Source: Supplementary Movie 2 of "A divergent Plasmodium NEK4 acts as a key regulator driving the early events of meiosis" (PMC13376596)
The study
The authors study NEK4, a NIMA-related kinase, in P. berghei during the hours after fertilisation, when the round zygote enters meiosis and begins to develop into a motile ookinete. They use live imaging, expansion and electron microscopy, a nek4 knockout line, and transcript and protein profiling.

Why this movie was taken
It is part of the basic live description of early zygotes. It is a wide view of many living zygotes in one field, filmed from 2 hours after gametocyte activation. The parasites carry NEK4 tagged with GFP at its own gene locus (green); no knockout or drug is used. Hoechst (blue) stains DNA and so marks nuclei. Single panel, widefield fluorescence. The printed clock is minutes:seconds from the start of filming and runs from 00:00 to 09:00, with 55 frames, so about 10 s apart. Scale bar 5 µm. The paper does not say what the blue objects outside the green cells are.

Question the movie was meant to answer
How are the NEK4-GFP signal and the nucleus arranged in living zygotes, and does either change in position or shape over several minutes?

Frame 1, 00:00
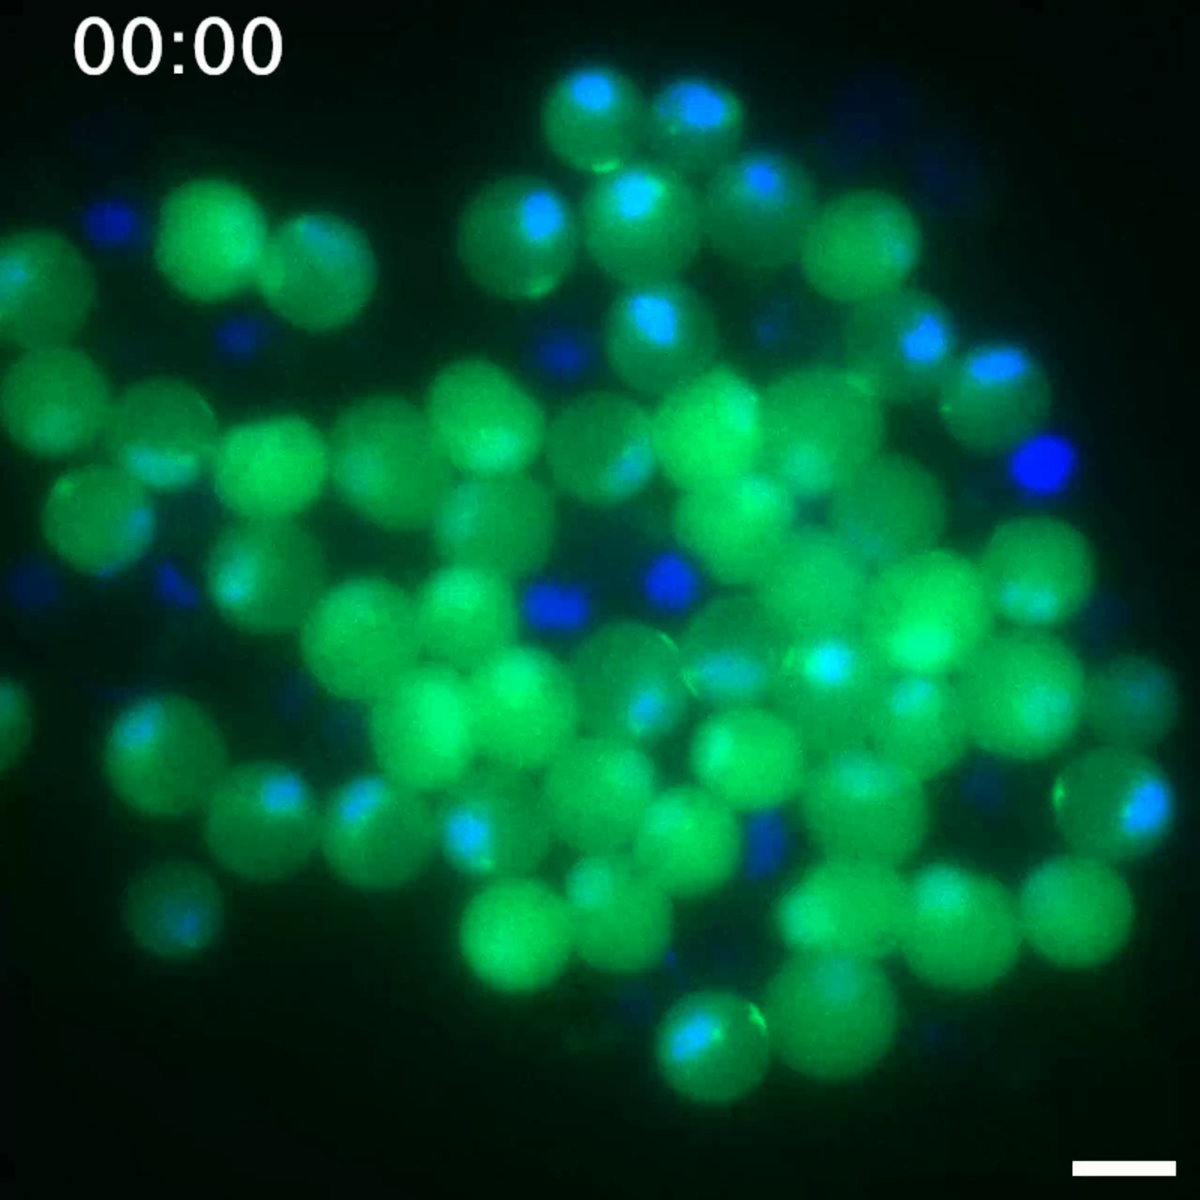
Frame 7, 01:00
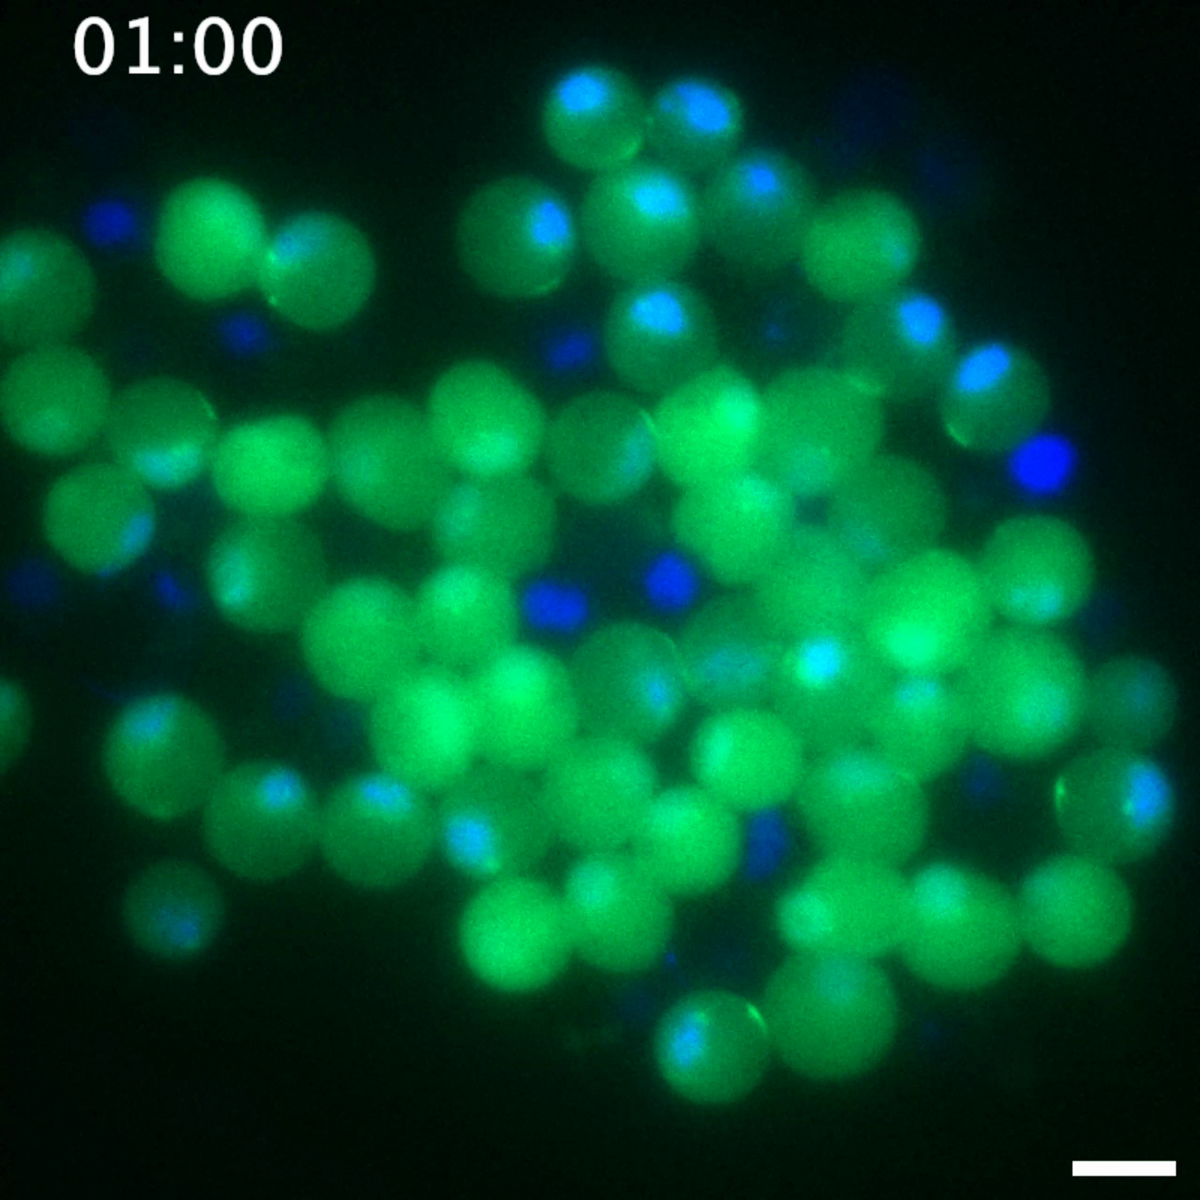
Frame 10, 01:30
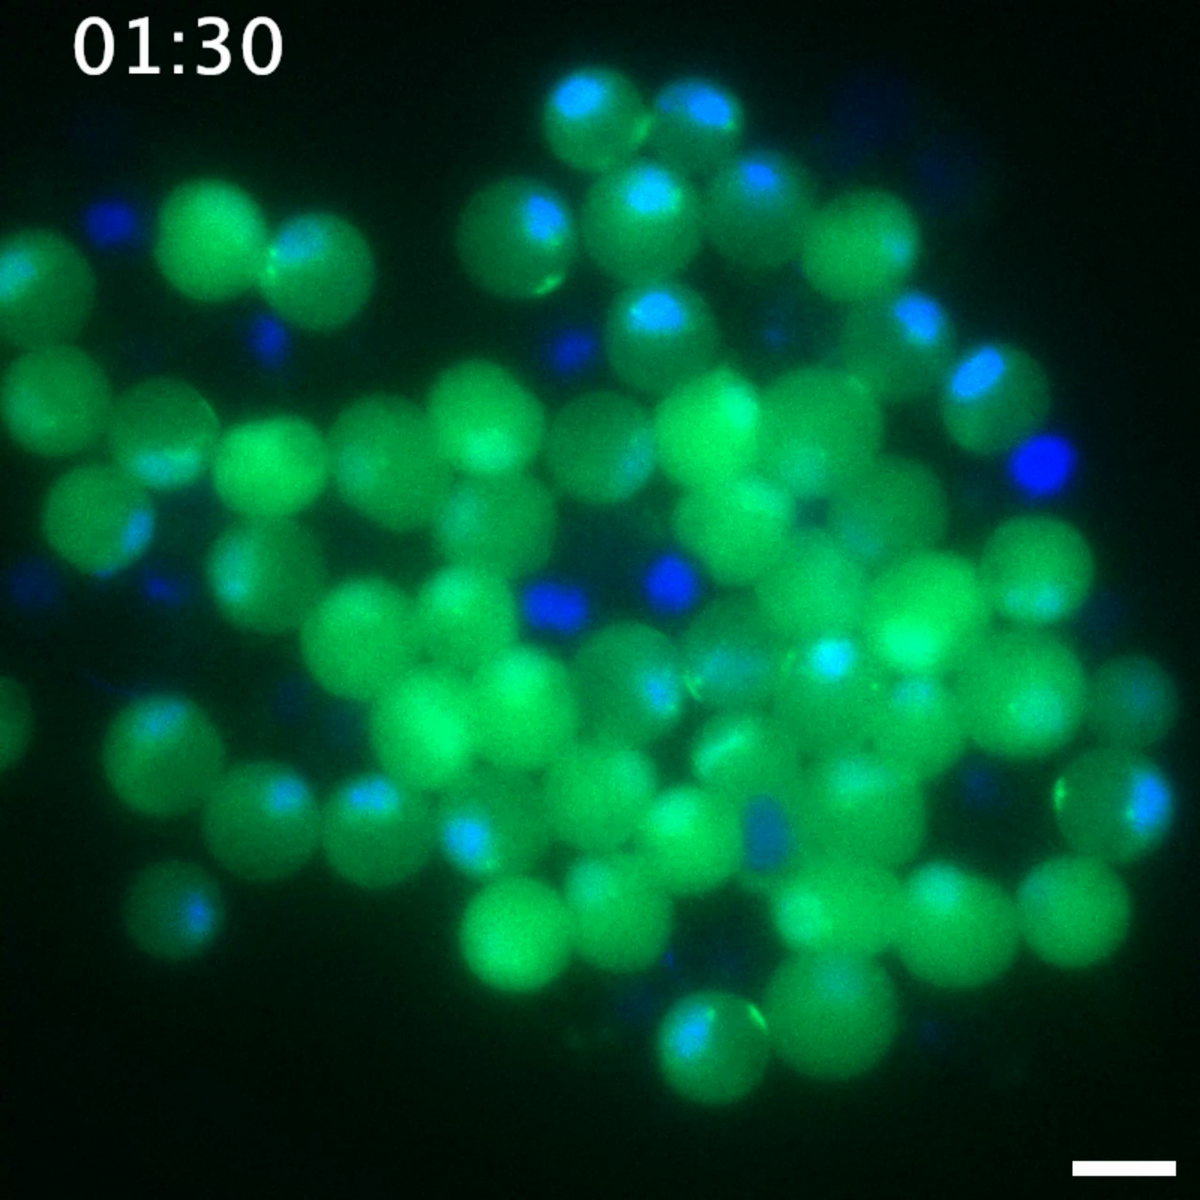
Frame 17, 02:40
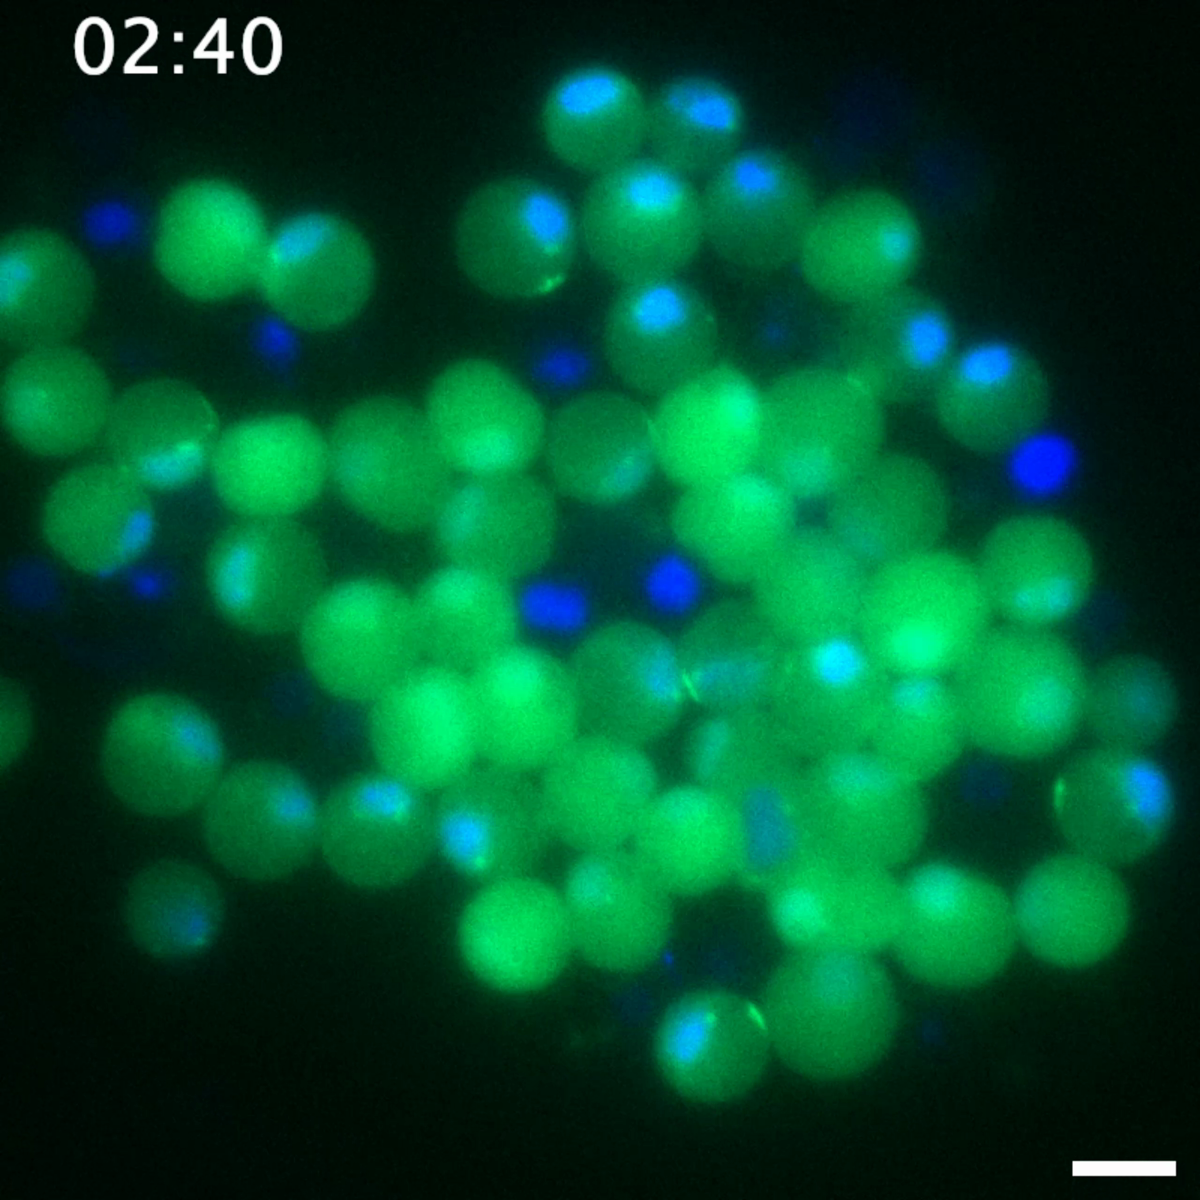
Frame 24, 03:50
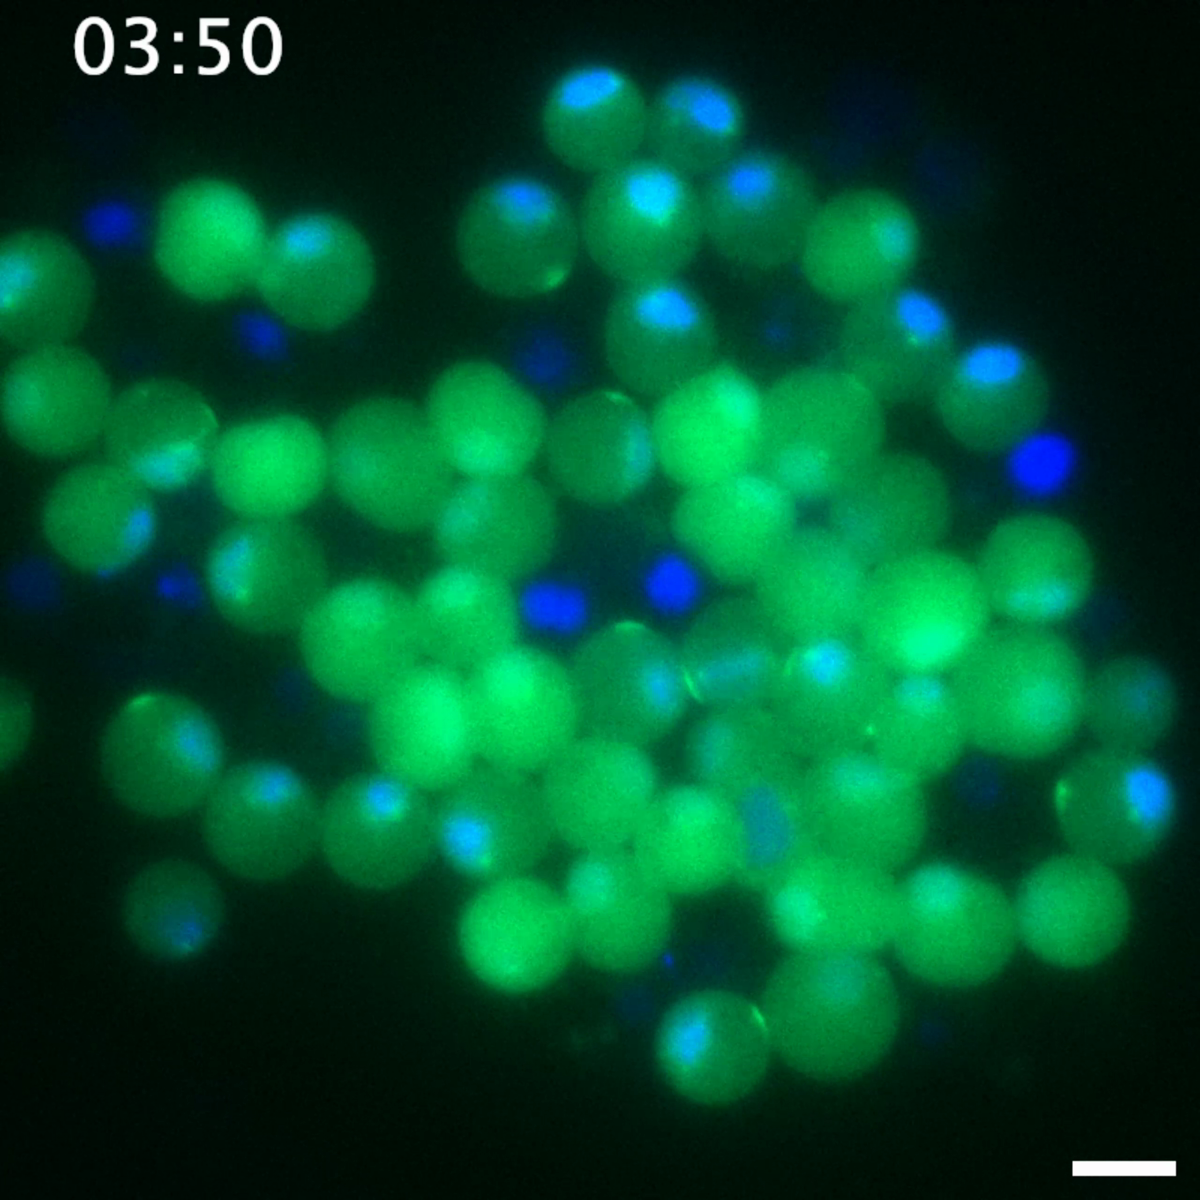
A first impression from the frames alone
The nucleus swings back and forth inside the zygote past a cortical NEK4 patch that stays put. Seen: the upper zygote's nucleus starts on one upper flank, reaches the top, swings partly back around 04:10-05:00, then crosses to the opposite shoulder by 09:00, while the lower-rim patch stays within roughly 10 degrees. The right-edge and lowest zygotes also change the nucleus-patch angle beside a near-fixed patch. Rigid rolling cannot change that angle if the patch is a stable mark. Known from other work: meiotic nuclei in fission yeast are hauled by dynein on microtubules. Inference: early Plasmodium zygotes may have an active nuclear movement around meiotic entry. The background only asks whether position changes, so reversible intracellular nuclear travel would be new.

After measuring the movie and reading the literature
Zygote nuclei swing past a fixed surface patch
In a living malaria zygote the nucleus travels around inside the round cell while a NEK4 patch at the cell edge stays nearly put, and this is the result the paper itself made the movie to show.

The tests that would show what moves the nucleus (drugs, dynein loss, 3D imaging) cannot be run on these files, and the one control I could measure, the knockout movie, came out against the reading: 13 knockout nuclei moved as far in 90 s as 28 controls. That tracking was crude, and the paper's three-experiment count shows a clear fall, but the cause remains untested here.

The early Plasmodium zygote is a sphere with an off-centre nucleus and often a bright NEK4 patch at its edge. The first reader saw the nucleus swing while the patch stayed. In the upper zygote this is real. The nucleus starts at about 54°, reaches about 87° by 03:40, returns to 65° at 05:00 and ends at 141°, while the patch stays near -49° with a scatter of 8°. The field drifts by at most 0.4 pixel. Allowing for depth, the angle between nucleus and patch still changes by about 60-70°, or 46-59° in a second fit. A rigidly rolling cell cannot do that. A neighbouring nucleus measured in the same way spans 0.9 µm against 3.1 µm.

The claim does not extend as firmly to the other two cells. In the right-edge zygote the patch is almost opposite the nucleus, so spin about that axis could produce much of the swing. In the lowest zygote the patch itself moves by about 30° after 07:40, shortly before the touching neighbour dims. So 3 of 3 named cells swing, but only 1 of 3 excludes rolling; a survey gave 1 of 8.

Nuclear movement is also seen in the EB1, DHC3 and 4 h NEK4 movies, though I did not establish movement past a fixed patch in them. An active, microtubule-linked motion is favoured by the paper's time course, knockout counts and protein localisation. Against it, none of five tracked nuclei shows clearly directed motion. A reviewer asked for a dynein inhibitor and the authors deferred it.

The finding is not new. The paper says that the edge signal is stationary, that this excludes whole-cell rotation, and that the motion resembles fission-yeast horsetail movement; it traces it in Fig 2a, counts it in Fig 2c and draws it as a two-way arc in Fig 2d. The preprint says the same. What remains is a caution that the no-rolling argument is strong in one cell here and weaker in the others, including the lowest zygote, shown in Movie 3, and an unproven hint that the nuclear spot does not always lead.

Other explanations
1. Rigid rolling or stage drift. Drift excluded. Rolling excluded in 1 of 3 named zygotes (upper); not excluded in the right-edge one (spin about the patch axis) or the lowest one (tilt after 07:40). As the main cause of all the movement: about 5%; as a contributor in the other two: about 25%.

2. Passive diffusion of the nucleus or cytoplasmic stirring, about 35%. For: no MSD exponent well above 1 in 5 nuclei, and no fall in the knockout movie in my tracking. Against: the paper's stage and knockout counts.

3. Patch signal re-forming at a fixed place rather than one stable mark, about 5%. Against: it persists in every sampled view.

4. Focus or segmentation artefact, under 3%. The crossing is plain by eye, and a neighbouring nucleus measured identically spans only 0.9 µm.

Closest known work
Nearest: PMC13376596, the source (opened). Same movie, same observation, same stationary-patch argument and same horsetail comparison; left as new only the angle-time numbers and the cell-by-cell limits of the no-rolling argument. PMC12776498, its preprint (opened): same argument. PMC4831013 (opened): fission-yeast horsetail movement, led by the spindle pole body along microtubules and TBZ-sensitive; same kind, different organism and geometry, and mechanism tested. PMC4359684 (not opened; abstract opening): fission-yeast nuclear movement spans meiotic DNA replication and prophase. Three searches gave no earlier report of Plasmodium zygote nuclear movement.

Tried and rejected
Against the reading: knockout against NEK4-GFP at 4 h over 90 s, median nuclear span 0.63 µm (n=13, 3 above 1 µm) against 0.56 µm (n=28, 2 above 1 µm) after local registration; 0.53 µm (n=21) against 0.46 µm (n=37) before. Tracks sometimes hopped (3.3 µm in one NEK4-GFP track), cells were not staged and there was no known positive in those movies, so it does not overturn Fig 3b but gives it no support.
Automatic patch survey: only 1 of 8 cells in the main movie exceeded 30° after depth correction; Movie 4 part rejected for misfitted circles.
Lead/trail test: inconclusive, with duplicate and hopping tracks.
First circle fit misplaced and discarded; first survey run crashed.

